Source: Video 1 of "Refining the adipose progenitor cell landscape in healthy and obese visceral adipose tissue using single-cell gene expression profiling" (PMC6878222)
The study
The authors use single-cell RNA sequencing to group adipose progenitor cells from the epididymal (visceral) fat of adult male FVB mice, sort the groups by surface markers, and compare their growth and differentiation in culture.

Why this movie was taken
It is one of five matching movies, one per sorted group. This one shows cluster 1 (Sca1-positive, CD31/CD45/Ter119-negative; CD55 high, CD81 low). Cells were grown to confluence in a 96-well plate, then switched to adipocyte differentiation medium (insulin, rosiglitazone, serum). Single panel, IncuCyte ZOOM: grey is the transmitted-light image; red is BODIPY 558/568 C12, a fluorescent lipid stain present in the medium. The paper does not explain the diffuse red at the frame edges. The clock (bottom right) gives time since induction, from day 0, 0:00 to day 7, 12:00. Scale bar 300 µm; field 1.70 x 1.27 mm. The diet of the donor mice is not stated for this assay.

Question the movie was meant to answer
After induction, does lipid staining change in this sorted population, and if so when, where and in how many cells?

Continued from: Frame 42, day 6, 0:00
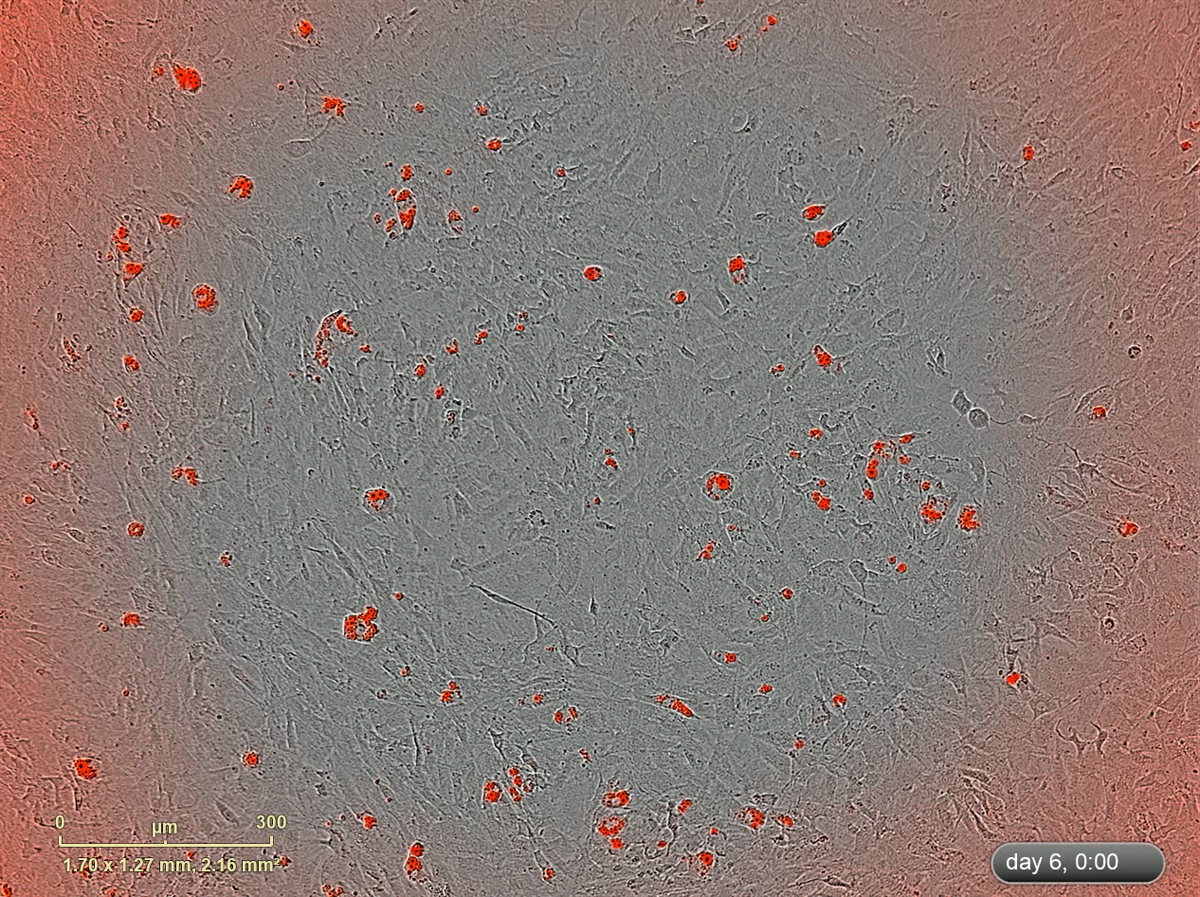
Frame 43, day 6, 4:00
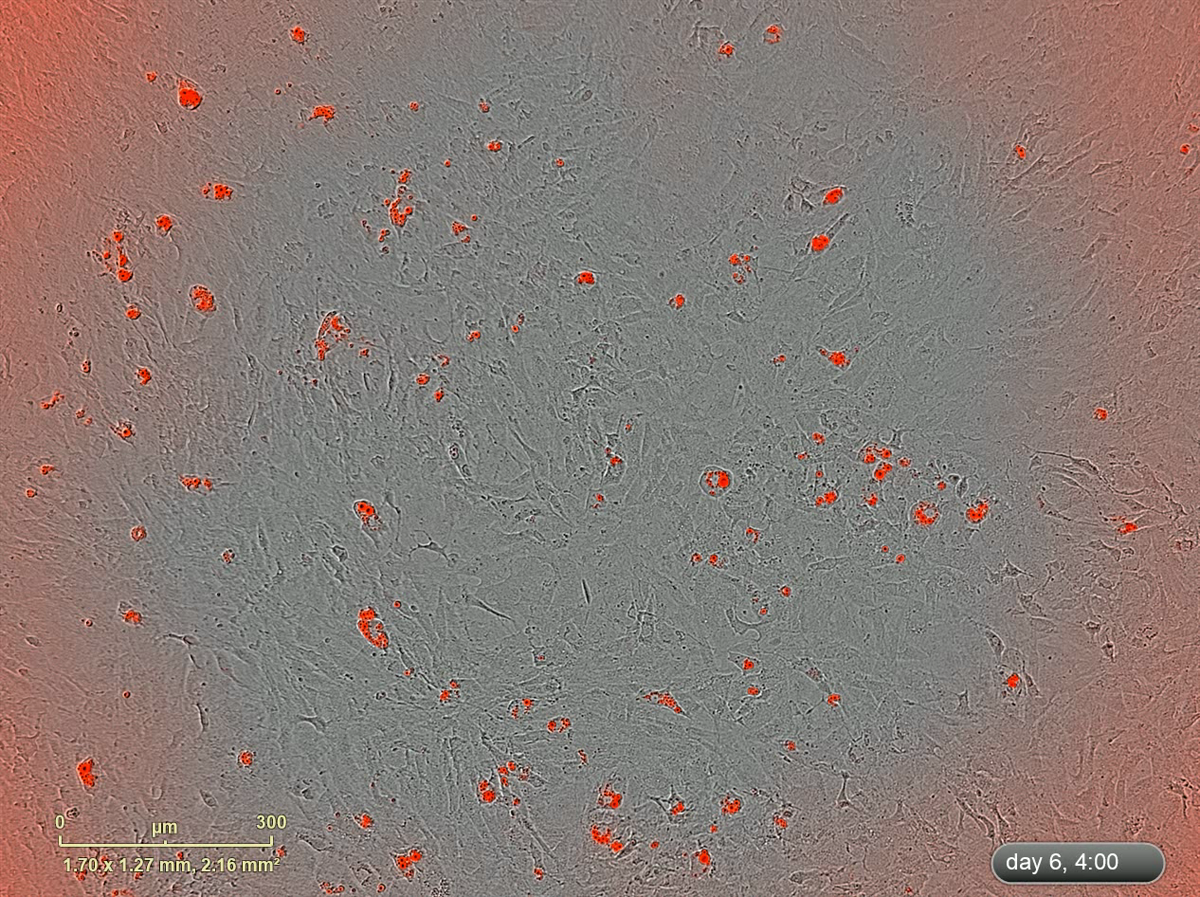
The responding progenitors are reshaping around lipid they already hold, without clear recruitment: roughly 85–95 cells or clusters still carry BODIPY. In the lower left-centre, the large cell elongates while its separate droplets still surround a clear zone. Above it, the rounded cell stretches too, its droplets gathering at one end. Upper centre, a compact store loosens into scattered puncta. Changes this quick probably reflect cytoskeletal tension and droplet repositioning more than triglyceride synthesis or lipolysis; none of these cells shows a single dominant droplet.

The labelled pair at upper right separates again, from about 40 to 70 µm, so their approach was not stable pairing. The two rounded, unlabelled cells toward the right are no longer recognisable there. They may have respread, after division or otherwise, or detached.

More unlabelled stellate cells stand out in the lower left, with thin processes and concave edges. They could be migrating over the sheet or retracting within it; they show no visible lipid storage.

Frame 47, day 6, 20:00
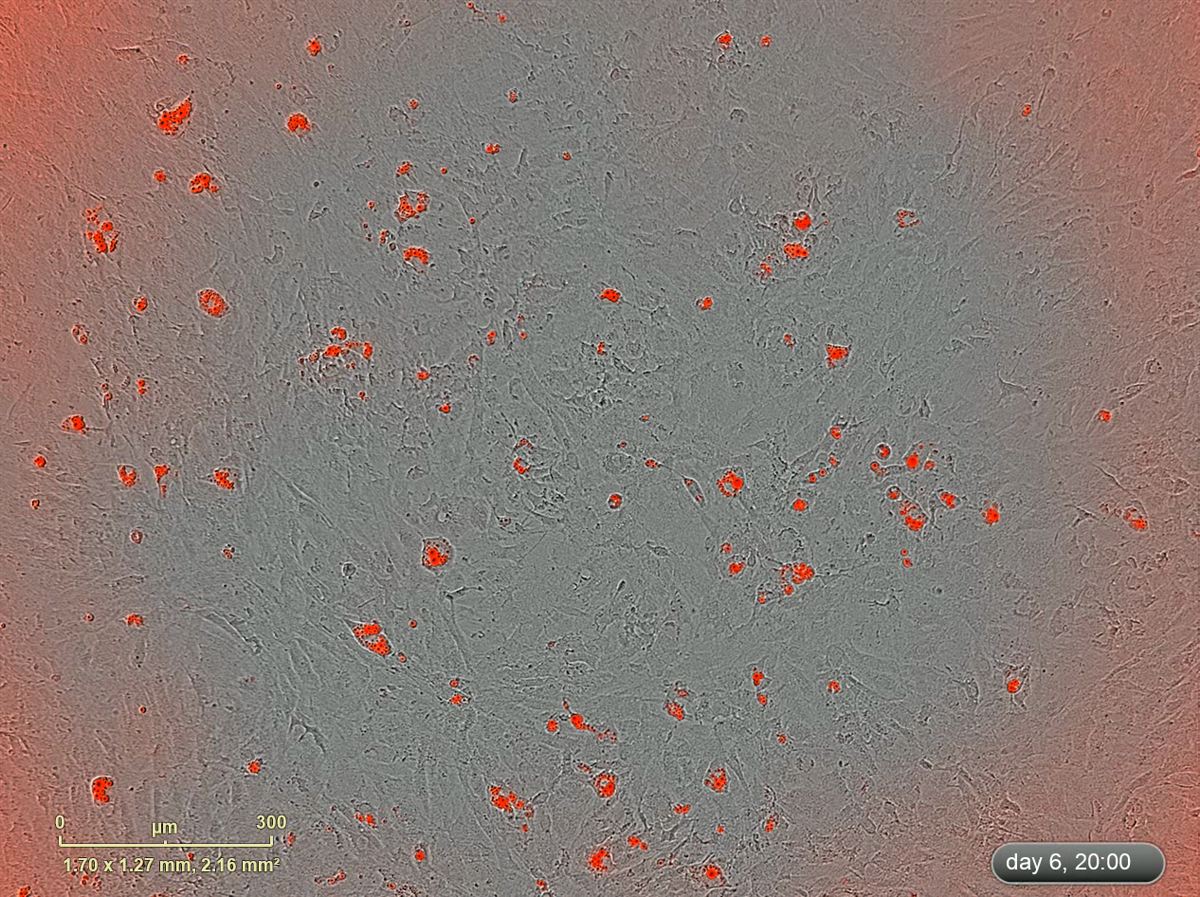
The responding progenitors are still migrating, filling and recruiting a few newcomers, without a sudden wave: roughly 95–105 cells or clusters carry BODIPY, up from 85–95, and the stained area grows by about 15%. The rounded cell in the lower left-centre travels about 110 µm relative to its neighbours, mostly by 16:00, then rounds up around two large droplets fringed by small ones. Near the left edge, three labelled bodies bunch together by 8:00, then spread apart, two of them moving about 50–60 µm. Adhesion and actomyosin traction evidently still operate in lipid-laden cells.

Right of centre, a patch with sparse puncta holds a well-filled, horseshoe-shaped cell by 16:00, through triglyceride loading, droplet gathering or arrival of a filled neighbour. At upper right, a dark granular patch gains faint signal, so slow responders still cross detection.

The arc left of centre now resolves into several droplet clusters spanning about 100 µm, so my single spreading cell may be several neighbours. Most of the sheet remains unlabelled.

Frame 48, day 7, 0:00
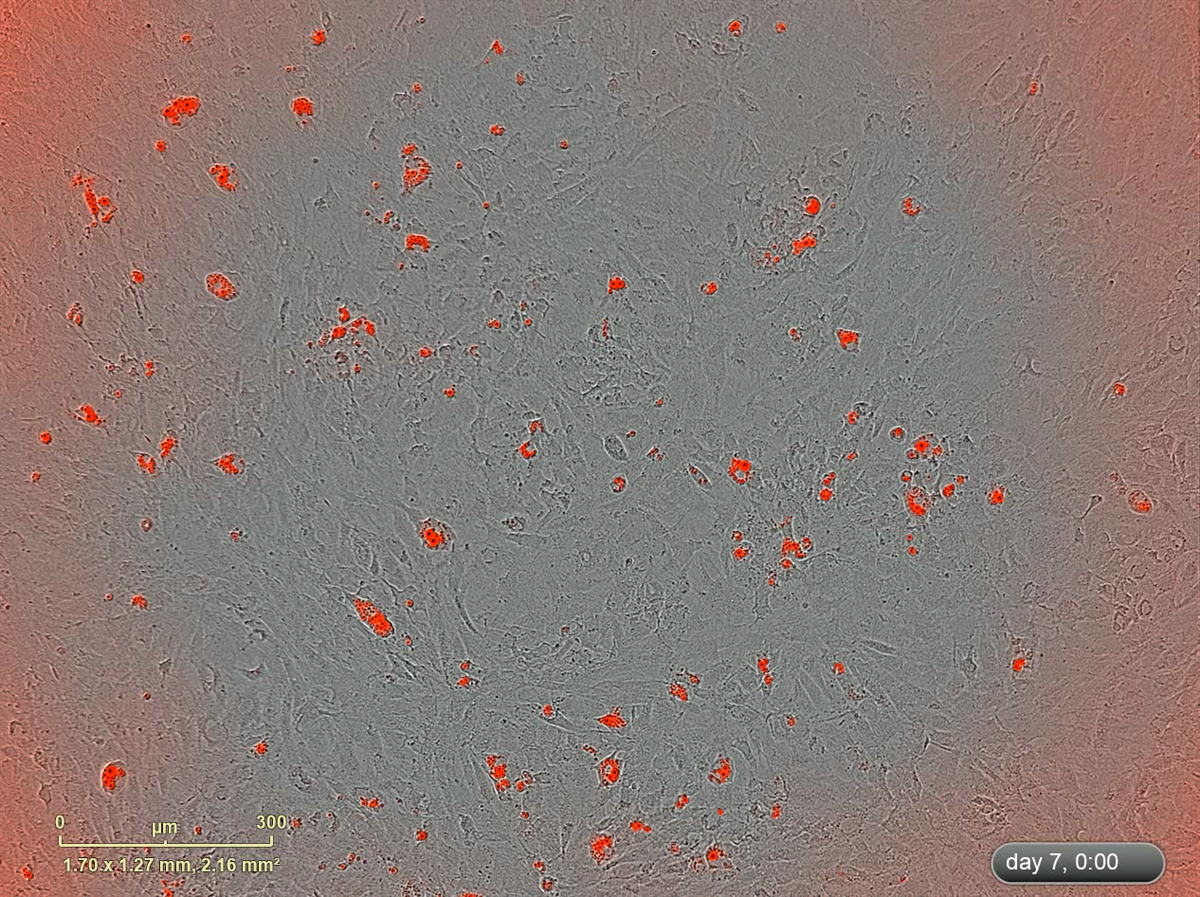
The responding progenitors are still reshaping around the lipid they hold, with no clear recruitment: roughly 95–105 cells or clusters carry BODIPY. Near the left edge, a labelled cell with a trailing tail compacts into a filled oval beside its neighbour, while above them another store strings out into a line. Near the lower edge, an elongated droplet-bearing cell shortens into a compact body. In the lower left-centre, droplets gathered at one end spread along an elongated cell. Opposite changes within four hours point to contraction, spreading and droplet transport rather than net triglyceride gain or loss. Most storage stays multilocular.

Left of centre, the arc keeps separate droplet clusters, supporting several neighbours. A dark, granular body without distinct BODIPY now stands out beneath it, and two similar rounded cells appear near the field centre. They may be unlabelled cells rounding before division or detachment, or phagocytes; granularity alone does not show lipid. Most of the sheet remains unlabelled at seven days.

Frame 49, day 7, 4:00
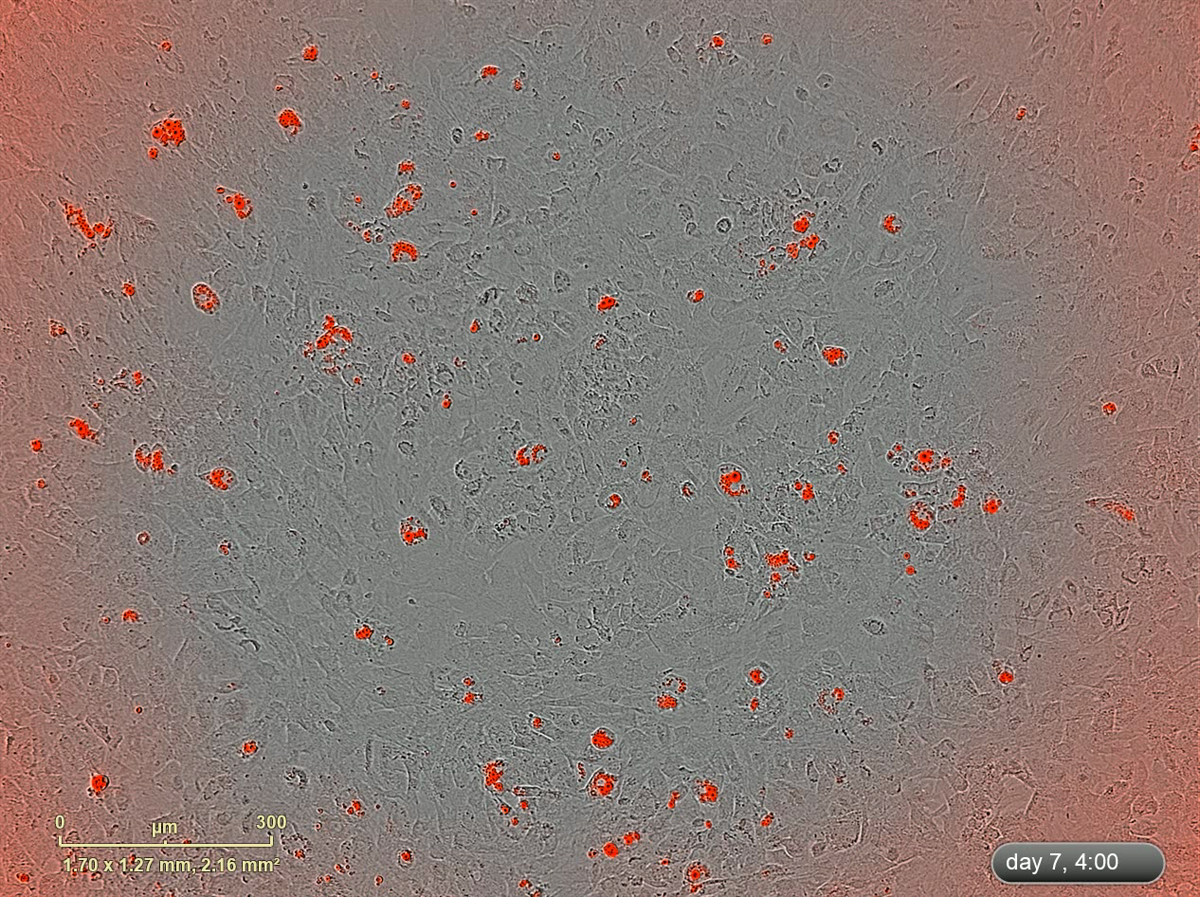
The unlabelled majority may now be changing shape without storing visible lipid. Many cells across the centre stand out as short ovals or rounded, dark-granular bodies rather than spindles or stellate cells. They could be retracting, preparing to divide or dying, but sharper focus probably exaggerates the change: the matching cluster 5 well also sharpens, and its background haze also falls, at this time. About 95–105 cells or clusters still carry BODIPY, so this is not a late wave of conversion.

The responders keep reshaping. In the lower left-centre, the elongated cell is reduced to a small, compact store, its stained area falling by about 70% within four hours, through tight packing, loss of lipid or detachment of most of the cell. Near the lower edge an angular cell becomes a sphere, while near the right edge a rounded one stretches. Near the left edge, two labelled neighbours close from about 40 to 20 µm and now lie side by side.

Beneath the arc, the dark granular body loosens and shows faint puncta, so calling it unlabelled was premature: it may hold weakly stained droplets, or overlap a labelled neighbour.

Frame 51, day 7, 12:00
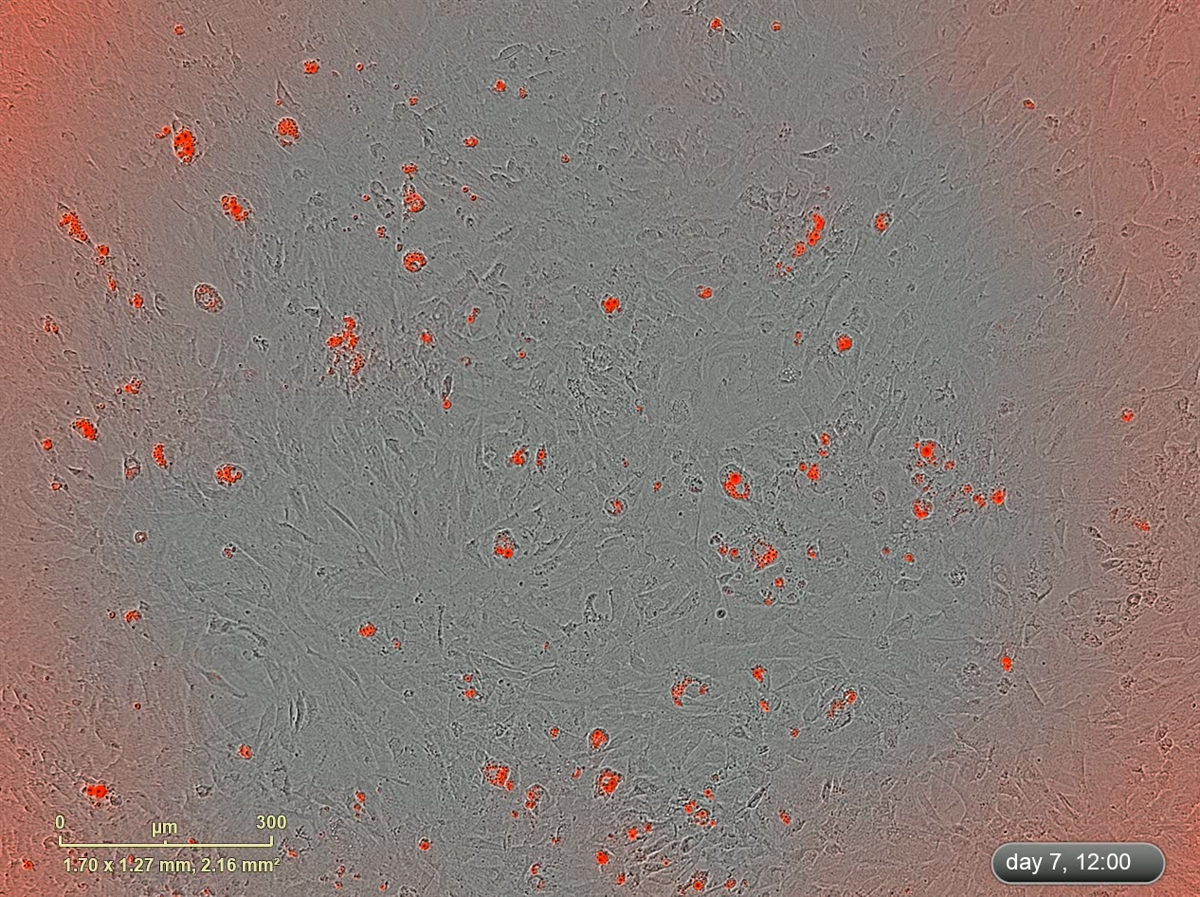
The responding progenitors lose BODIPY signal without clearly losing their droplets. The stained area falls by about a fifth, nearly all between 4:00 and 8:00, while roughly 90–100 cells or clusters stay labelled. In one round upper-left cell it falls by about two-thirds as its dark droplets persist, so loss or dilution of dye is likelier than lipolysis there. The matching cluster 5 well also dims by 8:00, so imaging or handling may contribute.

By 12:00 the unlabelled majority is again a confluent sheet of spindles in aligned streams, clearest below and left of centre, so the short ovals at 4:00 were reversible contraction or largely a focus effect.

In the lower left-centre, the rounded cell contracts by 8:00, then reaches a dark granular neighbour by 12:00, about 130 µm away in all. The elongated cell reduced to a small store at 4:00 does not spread again, favouring real loss. At upper right, scattered stores align into a curved string; near the lower edge, a filled cell loosens into puncta.

Over the movie, scattered cells began storing lipid mainly late on day 1. Recruitment slowed around days 3–4, then counts and stained area rose again through days 5–6. Storage stayed mostly multilocular in a minority, suggesting most of this group is refractory or slow.

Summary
Visceral-fat progenitors become fat cells when PPARγ, activated here by rosiglitazone, switches on lipid-handling genes. Insulin favours triglyceride synthesis over breakdown, and BODIPY C12 reports the resulting lipid uptake and storage. The CD55-high progenitors began as a confluent sheet of aligned spindles without distinct droplets. Through day 1, 4:00, the sheet looked flatter and broader, with no clear lipid storage. About half a dozen cells or cell-sized bodies were labelled at day 1, 8:00. Recruitment was steepest between 16:00 on day 1 and the start of day 2, reaching 35–40 by day 2, 8:00, then slowed to 70–80 by day 4, 2:34. It did not plateau: counts rose to about 85–95 by day 5, 20:00 and 95–105 by day 6, 20:00, and stained area grew nearly 80% from day 5, 0:00 to day 7, 0:00. It then fell by about a fifth, mostly between 4:00 and 8:00 on day 7. Responders filled, moved and rearranged their droplets, and some lost signal. Their stores stayed mostly multilocular, typical of immature adipocytes in culture, though a few built droplets 10 µm or more across. Most of the sheet stayed unlabelled and confluent, so only a minority visibly responded, probably because the others were refractory or slow.

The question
Yes, lipid staining changes, but only in a minority. Day 0, 0:00 shows no distinct droplet clusters; day 2, 8:00 shows 35–40 labelled cells or clusters; day 4, 2:34 shows 70–80, day 6, 0:00 about 85–95 and day 7, 12:00 about 90–100. Labelled cells are scattered, with loose groups right of centre, toward the left and along the lower edge. The movie answers when and where clearly for bright cells, but how many only partly. Touching cells and fragments blur the counts, edge haze may hide weak signal, and no nuclear stain gives a percentage. In the matching movies, near the end of day 5, clusters 2, 4 and 6 carry about four to five times this stained area, while cluster 5 is as sparse as cluster 1. These are single fields, clusters 2, 4 and 6 follow a different imaging schedule, and lipid uptake alone does not prove adipocyte identity.

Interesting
1. Lipid-laden cells keep migrating, some about 100 µm relative to neighbours. Droplet storage may precede loss of progenitor-like motility, or a few may be phagocytes. Motility is fairly certain; identity is not. Dense time-lapse with a PPARγ or adiponectin reporter, then perilipin and F4/80 staining, would separate these.

2. Labelled cells appear in local groups, notably right of centre. Related cells may share commitment, or neighbours and local conditions may promote it. Grouping looks real but is untested statistically. Multicolour clonal tagging and spatial statistics, plus replating sorted responders and non-responders, would test this.

3. Granularity and BODIPY do not always agree. Toward the upper left, one round cell can be followed from day 6, 0:00: it stays brightly labelled to day 7, 4:00, then loses about two-thirds of its stained area by 12:00 while its dark droplets persist. Left of centre, another cell dims through day 5, 0:00, then refills with two large droplets. Dye turnover or dilution may explain the first and droplet remodelling the second; imaging or handling changes may contribute to the day 7 dimming. Pulse-chase BODIPY C12 with endpoint neutral-lipid and perilipin staining, with and without a lipase inhibitor, would help.

